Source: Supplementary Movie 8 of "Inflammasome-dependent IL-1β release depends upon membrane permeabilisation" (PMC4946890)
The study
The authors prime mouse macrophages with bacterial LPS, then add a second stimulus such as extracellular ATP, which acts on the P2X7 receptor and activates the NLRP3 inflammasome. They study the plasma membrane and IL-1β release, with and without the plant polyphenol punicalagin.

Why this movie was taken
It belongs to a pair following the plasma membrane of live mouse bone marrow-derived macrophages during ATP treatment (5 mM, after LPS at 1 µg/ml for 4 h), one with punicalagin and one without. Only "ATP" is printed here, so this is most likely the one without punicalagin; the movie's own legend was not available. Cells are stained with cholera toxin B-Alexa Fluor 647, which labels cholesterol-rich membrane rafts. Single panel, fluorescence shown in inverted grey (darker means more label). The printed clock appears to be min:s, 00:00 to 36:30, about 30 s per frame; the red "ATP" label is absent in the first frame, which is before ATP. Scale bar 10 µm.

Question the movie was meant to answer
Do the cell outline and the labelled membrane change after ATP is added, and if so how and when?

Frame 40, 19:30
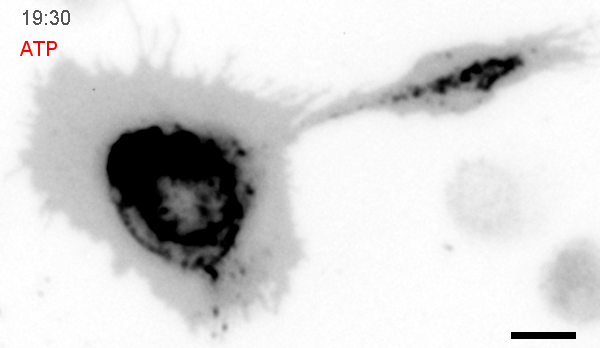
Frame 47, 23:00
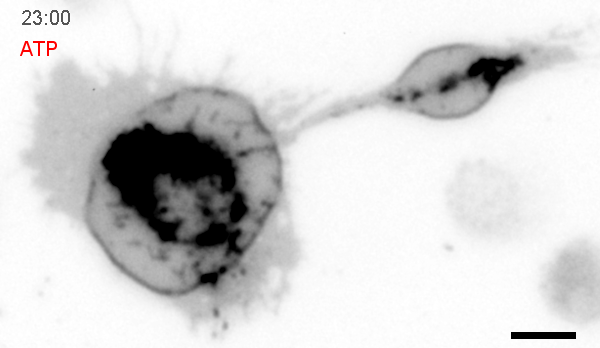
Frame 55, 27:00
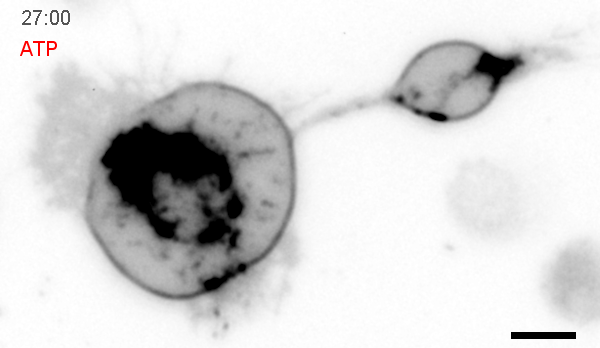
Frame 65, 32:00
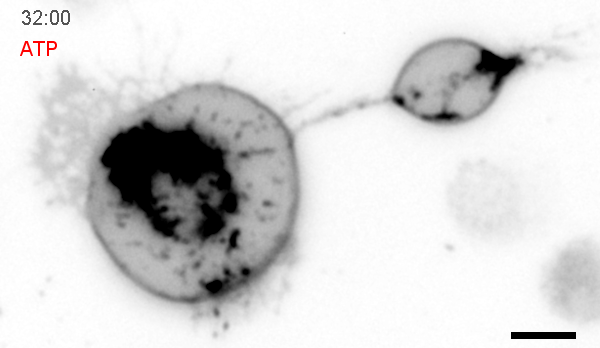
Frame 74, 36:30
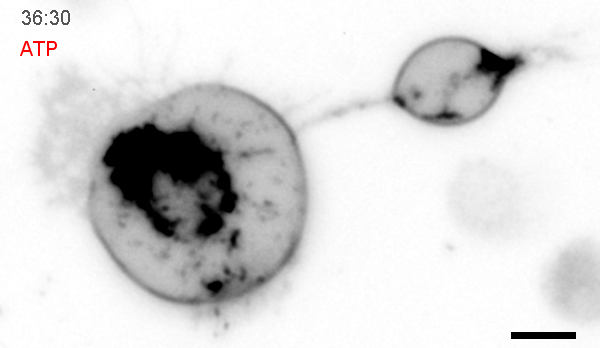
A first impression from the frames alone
The lamella opens into a mesh of holes from within, without simply retracting. Seen: the lamella is mottled after 23:00, has plain holes by 29:00, and remains as a label-positive network to the end. Holes open inside the sheet and not only at its margin. Its label falls to about half the pre-ATP level, more than the roughly 15% loss in nearby rounded cells. Established: a lamella is two closely apposed plasma membrane sheets. Inference: true holes would require the upper and lower sheets to fuse or tear at many sites. Alternatively the upper sheet drains toward the dome, leaving the adhered lower sheet, which could roughly halve the label. Either would be a membrane event distinct from ballooning, and it could leave raft-rich remnants on the substrate or a leak site separate from the cell body.

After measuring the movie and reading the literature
Flattened cell skirt turns into a net
In the one ATP-treated macrophage that could be examined, the thin skirt left stuck to the glass after ballooning slowly opened small label-poor gaps over about ten minutes and remained as a dim net; why it does so was not tested.

No test in this movie can say whether the gaps pass through the cell: it has one membrane label and one scorable cell. What is seen is narrower but real.

When ATP makes this macrophage swell, its body forms a large dome and leaves a thin lamella spread on the glass. In 1 of 1 ballooning cells with a broad lamella, that sheet becomes a mesh. A detector on one fixed area finds 22 dips late in the movie and one before, and the pattern stays in place once made. Registration and the width of a small spot are stable. A second lamella of the same cell also opens, but margin gaps there predate the dome.

The dome grows mainly between frames 37 and 49. Of 22 gaps, 19 begin at frame 49 or later and three at 45-47, and they deepen over minutes. The mesh thus mostly follows the swelling; cause is untested.

The reported halving needs correction. Part of the loss since before ATP comes early, as endosomes and haze clear. From frame 41 the lamella loses about 44%, the strands about 35% and a rounded cell 13%.

Are both membranes missing in a gap, or only the upper one? Six of 16 gaps look too dark for one sheet, but all six lie near the edge of the measured area. The other ten keep 0.29-0.50 of the mesh, and at the blur measured on a spot the one-sheet model fits better; with larger assumed blur that advantage disappears. I therefore put retraction between adhesions at about 50% and a remaining lower membrane at about 35%, both inferred. Leakage through the lamella is untested.

Repetition cannot be tested. The punicalagin + ATP cell shows no mesh by eye but never balloons; my numerical measure failed on it because of endosomes. Two CTB movies lack ATP, and the Venus cells show no lamella.

The paper cites this movie for bleb formation. Figure 7c shows the same cell and marks only the balloons; a faint remnant is visible but unmarked. The nearest paper I opened describes membrane footprints left by apoptotic cells (PMC12528690); what is left as new is a perforated lamella after ATP ballooning, in one cell. My searches cover open-access titles and abstracts only. I class it as a new case of a known kind, of modest interest.

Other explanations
(a) Upper membrane drains or opens while an adhered lower membrane stays: about 35%. For: the median gap holds at 0.39-0.43 of its plateau level; ten of 16 deconvolved floors are 0.29-0.50 and the one-sheet model wins at the measured blur. Against: the models nearly tie at 2.8 px (3.38 against 3.53) and empty holes do slightly better at 3.3 px (3.57 against 3.83); observed floors spread from 11 to 37 where this model gives 26 or more; levels show no clean peak at 0.5.
(b) Toxin or lipid redistribution, or local thinning, in an intact double sheet: about 10%. Against: the deep gaps and strand-like late form. Not excluded.
(c) Bleaching, focus, drift or compression: about 5%. Against: fixed gaps, stable registration and spot width.
(d) The gaps as a leak site for IL-1β or dye: untested, no dye channel in this movie.

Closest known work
Nearest paper opened: PMC12528690 (passages). Same: dying adherent cells leave membrane attached to the substrate. Differs: apoptotic contraction, before blebbing, actin-rich footprints that round into roughly 2 µm vesicles. Left as new: a lamella becoming a perforated net after ATP-driven ballooning, in one cell. PMC6294780 (opened, passages): CTB-labelled macrophages swell in pyroptosis and stay attached until they become Sytox positive; no lamella holes in the passages read. PMC5102442 (opened, passages): pinned double bilayers rupture in the upper sheet, a lipid-only model for rival (a). PMC6750930 (abstract in search only): live macrophages leave roughly 30 nm cholesterol-rich membrane fragments when filopodia and lamellipodia retract. PMC5490010 (abstract in search only): cellular dewetting opens tunnels in endothelial cells exposed to bacterial toxins.

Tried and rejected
Drift, focus and bleaching as the cause. Edge width as a focus measure: margin too ragged. Deconvolution and forward models to tell empty from one-sheet gaps: the measured spot size favours one sheet, larger blur favours neither or empty holes; undecided. Numerical dip measure in Movie 9: contaminated by endosomes (-0.23 at frame 24, -0.29 at 73, similar to the ATP cell's late -0.27), so it failed as a control and its absence there rests on the eye. Sudden rupture: openings deepen over minutes, but frames are 30 s apart and traces were averaged over 3 frames, so brief steps could be hidden.

